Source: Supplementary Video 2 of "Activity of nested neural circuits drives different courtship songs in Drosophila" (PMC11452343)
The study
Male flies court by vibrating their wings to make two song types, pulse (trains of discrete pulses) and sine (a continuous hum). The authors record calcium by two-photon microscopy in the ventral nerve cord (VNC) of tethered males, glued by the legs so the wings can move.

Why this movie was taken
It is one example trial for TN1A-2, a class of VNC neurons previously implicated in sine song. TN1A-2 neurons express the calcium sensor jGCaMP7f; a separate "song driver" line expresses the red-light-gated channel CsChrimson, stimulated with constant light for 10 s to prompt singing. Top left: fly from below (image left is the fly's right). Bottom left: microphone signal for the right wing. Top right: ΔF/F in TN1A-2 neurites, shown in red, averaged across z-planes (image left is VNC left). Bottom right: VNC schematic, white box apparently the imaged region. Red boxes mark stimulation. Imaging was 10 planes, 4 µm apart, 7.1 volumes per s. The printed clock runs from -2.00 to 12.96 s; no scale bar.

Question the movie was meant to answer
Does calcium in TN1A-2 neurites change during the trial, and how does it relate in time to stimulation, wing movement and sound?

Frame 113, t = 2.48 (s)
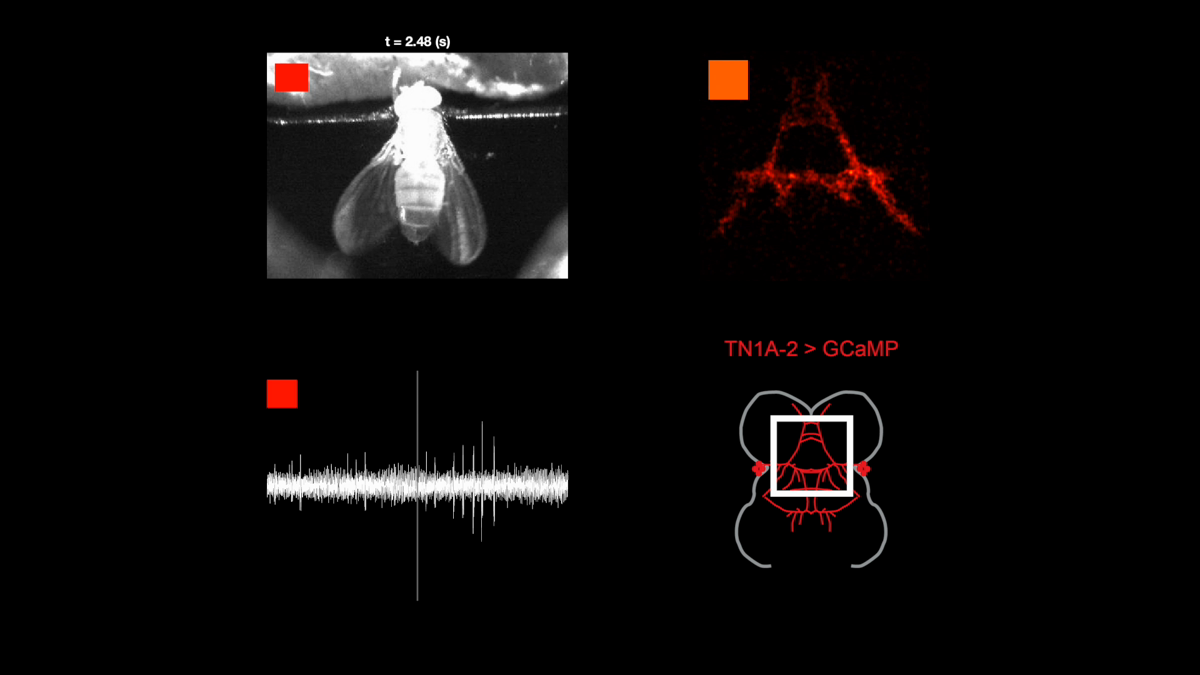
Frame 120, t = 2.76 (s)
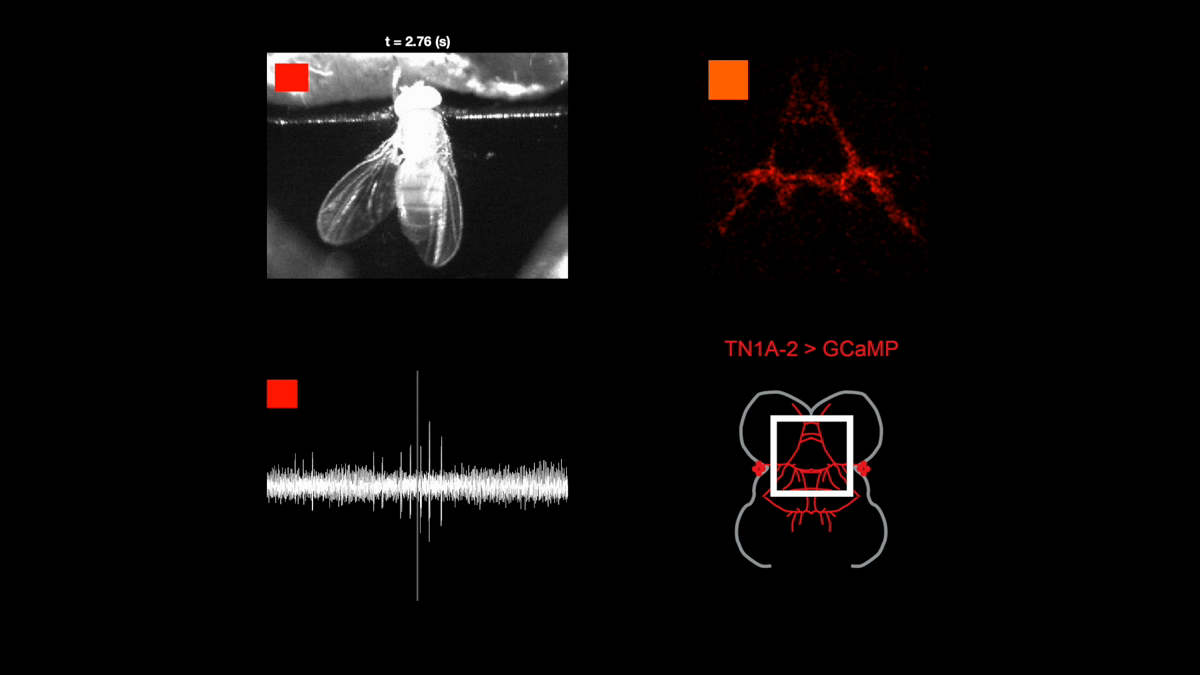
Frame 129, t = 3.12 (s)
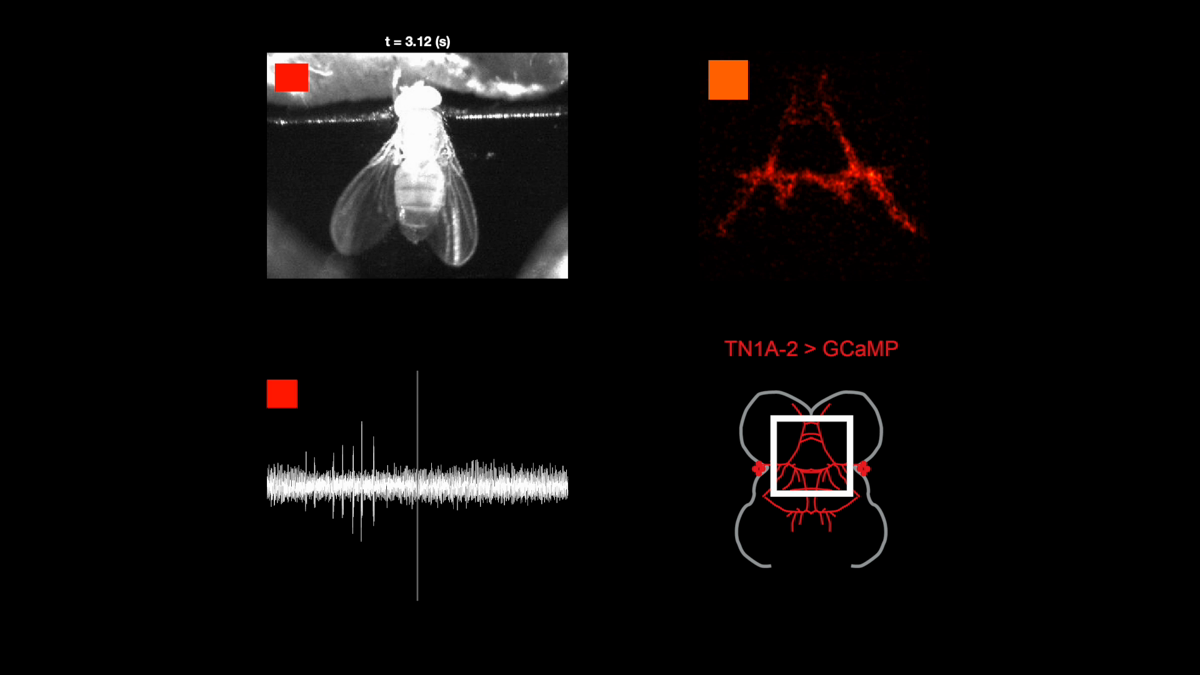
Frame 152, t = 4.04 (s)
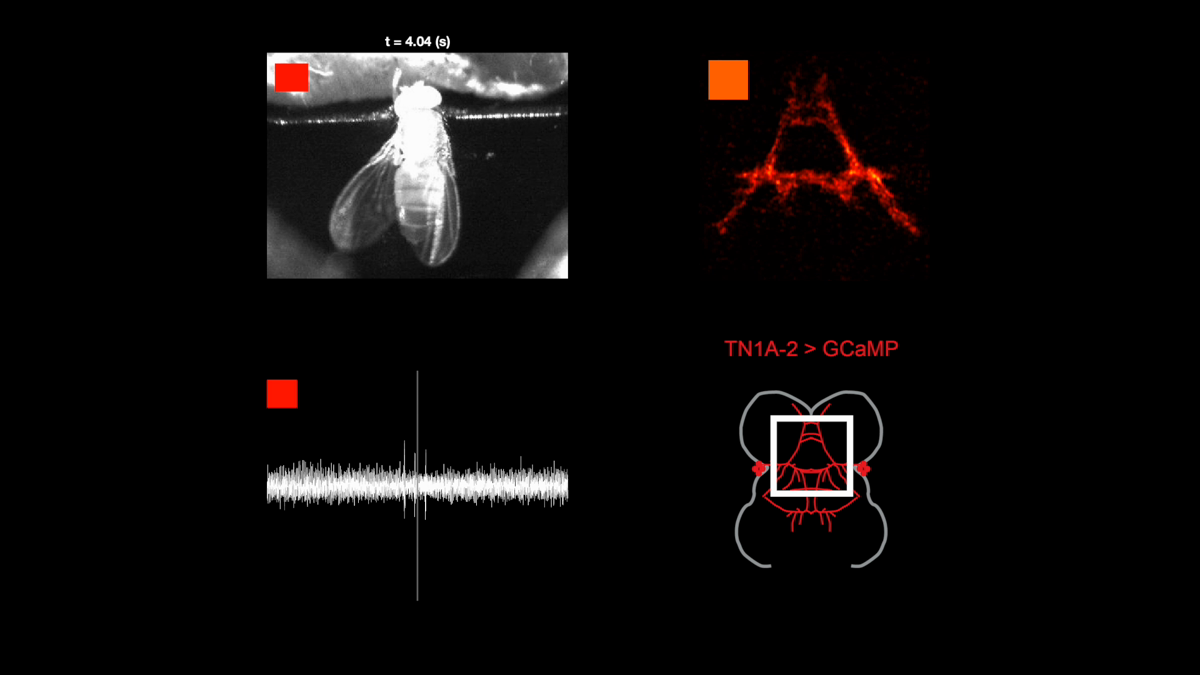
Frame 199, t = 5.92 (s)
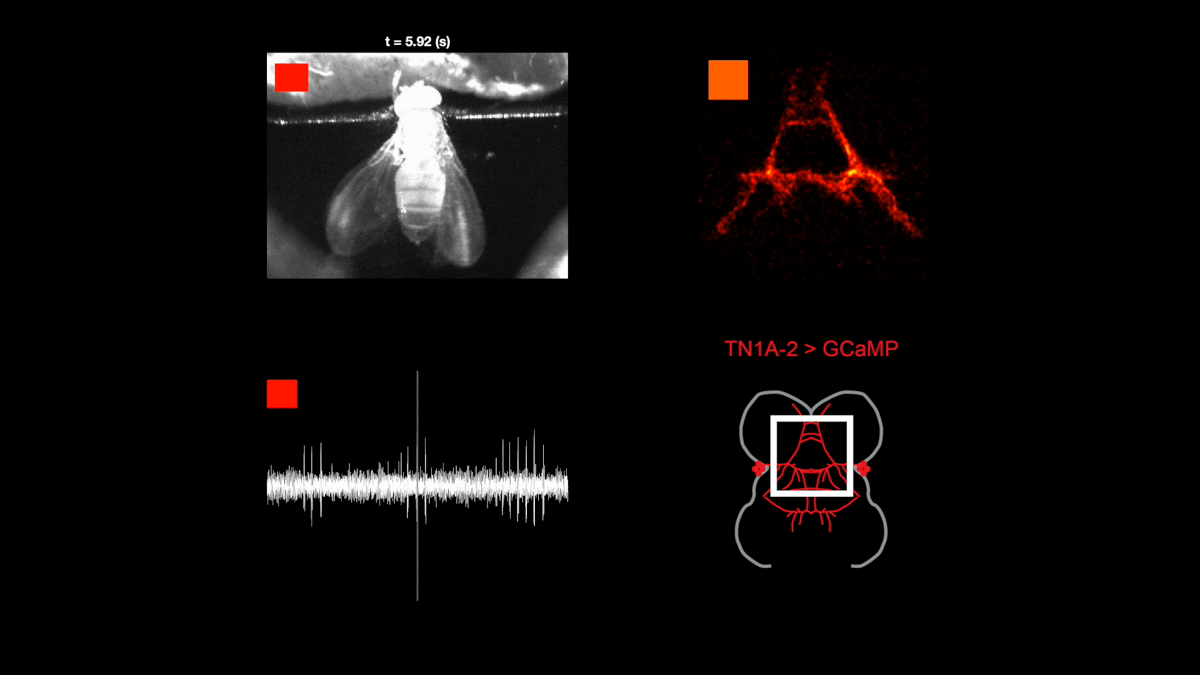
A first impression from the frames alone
TN1A-2 calcium steps down in the longer pulse trains and rebounds with the hum under unchanged driver light. Seen: calcium falls by about 20%, 20% and 30% in the trains ending near 2.9, 6.6 and 8.0 s. It recovers by about 3.0 s and 6.7-7.0 s, and partly after 8.0 s. The light is constant, so build-up or steady adaptation alone does not give three falls and recoveries. Inference: song-type switching modulates these neurons within the VNC. Loss of excitation, inhibition from pulse-driving neurons, or changed wing feedback could all do this. A caution is that calcium also fell by about a sixth near 8.9 s without pulses.

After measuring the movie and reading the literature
Hum-song neurons dip during pulse trains; already published
In one trial of a singing male fly, calcium in neurons that promote the humming song fell in 9 of the 10 later pulse bouts and usually climbed again afterwards, but the source paper already plots what appears to be this same trial and reports the effect averaged over six flies.

TN1A-2 neurons promote the humming 'sine' song of male flies. The first reader saw their calcium drop during three pulse trains and recover with the hum, while the light driving song stayed constant.

Not testable here: the cause, axial tissue movement, and repetition, since no other movie shows TN1A-2.

The drops are real in this one trial. I inverted the colour map, averaged the neurites over 106 volumes and rebuilt the sound trace. All 3 named dips are there (-18, -19, -29%), with two full recoveries and one partial. Using the authors' song labels, read by eye from Fig. 1k, calcium fell in 9 of 10 pulse bouts from 2.46 s onward. It rose in all 4 earlier bouts, during the slow build-up. With the paper's own transition measure, 10 of 11 pulse-to-sine changes were positive but only 7 of 11 sine-to-pulse changes were negative. The rise with sine is thus more consistent than the fall with pulse, as the paper says. The link between pulses and falling calcium exceeded 1000 circular shifts, and lateral movement did not explain it. The reader's worry about a pulse-free dip near 8.9 s goes away, because faint pulse song is labelled there.

The same method on dPR1, a pulse-preferring cell, gave the opposite sign. The pan-neuronal movie showed no significant negative pixels but cannot resolve TN1A-2.

The paper already contains the finding. Fig. 1k appears to plot this trial, dips included. Fig. 1l,m averages six flies, and further panels cover cell bodies, bout length and all sine-preferring TN1 cells. The proposed averaging across flies has been done.

The interpretation is partly supported. Song-type modulation is shown; its origin 'within the VNC' is not. This song needs the head, and pMP2 descending neurons are song-type selective, although TN1A-2 receives little from them. Wing removal changes little, but that experiment did not examine switching. Inhibition with rebound was proposed by Roemschied et al.; against it, 76 of 77 responsive TN1 cells rose during pIP10-driven pulse song. Loss of excitation and inhibition cannot be separated.

One idea remains: near-silence of TN1A-2 in some pulse bouts, because falls can be as steep as after light-off. Only 3 of 5 longer bouts fit, the longest late bout and the first do not, so I give it 8%. Overall this is a confirmed, already published observation.

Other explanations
1. Axial or thorax motion. Test needed (a calcium-insensitive channel) not available. For: legs, not thorax, are glued (ED Fig. 2), so the thorax can move with song. Against: no lateral correlation, opposite sign in dPR1 in another fly, faint pulses at 8.6-9.0 s still go with a fall. About 0.08.

2. Slow build-up or adaptation alone. For: it dominates the first 2.4 s (0 of 4 bouts fall). Against: repeated falls and recoveries under constant light, 0 of 1000 shifts. About 0.01 as the whole story.

3. Wing feedback as cause. For: wing posture changes at transitions. Against: wing removal barely changes TN1A-2 responses to pIP10 activation (ED Fig. 4m, n=6 flies per group), but that does not test switching. About 0.1 as contributor.

4. Inhibition with rebound (PMC10600009). For: the shape fits; anti-correlated TN1 cells reported. Against: 76 of 77 responsive TN1 cells rise during pIP10-driven pulse song; vPR9 cells are not reciprocal. About 0.3 as part of the mechanism.

5. Display scaling. Changes fractions, not timing; the authors' dF/F trace shows the same dips. Under 0.01 for existence.

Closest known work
PMC11452343 (opened; the source): same neurons, apparently same trial, same effect, averaged over flies. It calls the fall slight and concludes TN1A-2 is active in both songs. Nothing of the finding as written is left as new.

PMC10600009 (opened): mutual inhibition and rebound between pulse and sine nodes, with TN1 somata anti-correlated with pIP10 activation. Differs: dsx TN1 cells, calcium aligned to the stimulus, no transition-aligned recording in the passages read.

PMC10312520 and PMC12559195: listed by search, not opened.

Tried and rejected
- Lateral motion as the cause: no correlation. Axial motion: untestable.
- Chance alignment: circular shifts and rolled labels.
- Generic loss of fluorescence with pulses: opposite sign in dPR1, no significant negative pixels in Video 4.
- The claim that every pulse bout lowers calcium: rejected, 0 of 4 early bouts fall.
- The claim that only long trains lower calcium: rejected, short bouts also fall, by less.
- My earlier wording that falls in trains equal the light-off decay: narrowed to 3 of 5 bouts; it had used windows chosen around peaks.
- The 8.9 s counter-example: pulse song is labelled there.
- Regional differences: ROIs too small or noisy.
- A check gave no output and was rerun as a check.

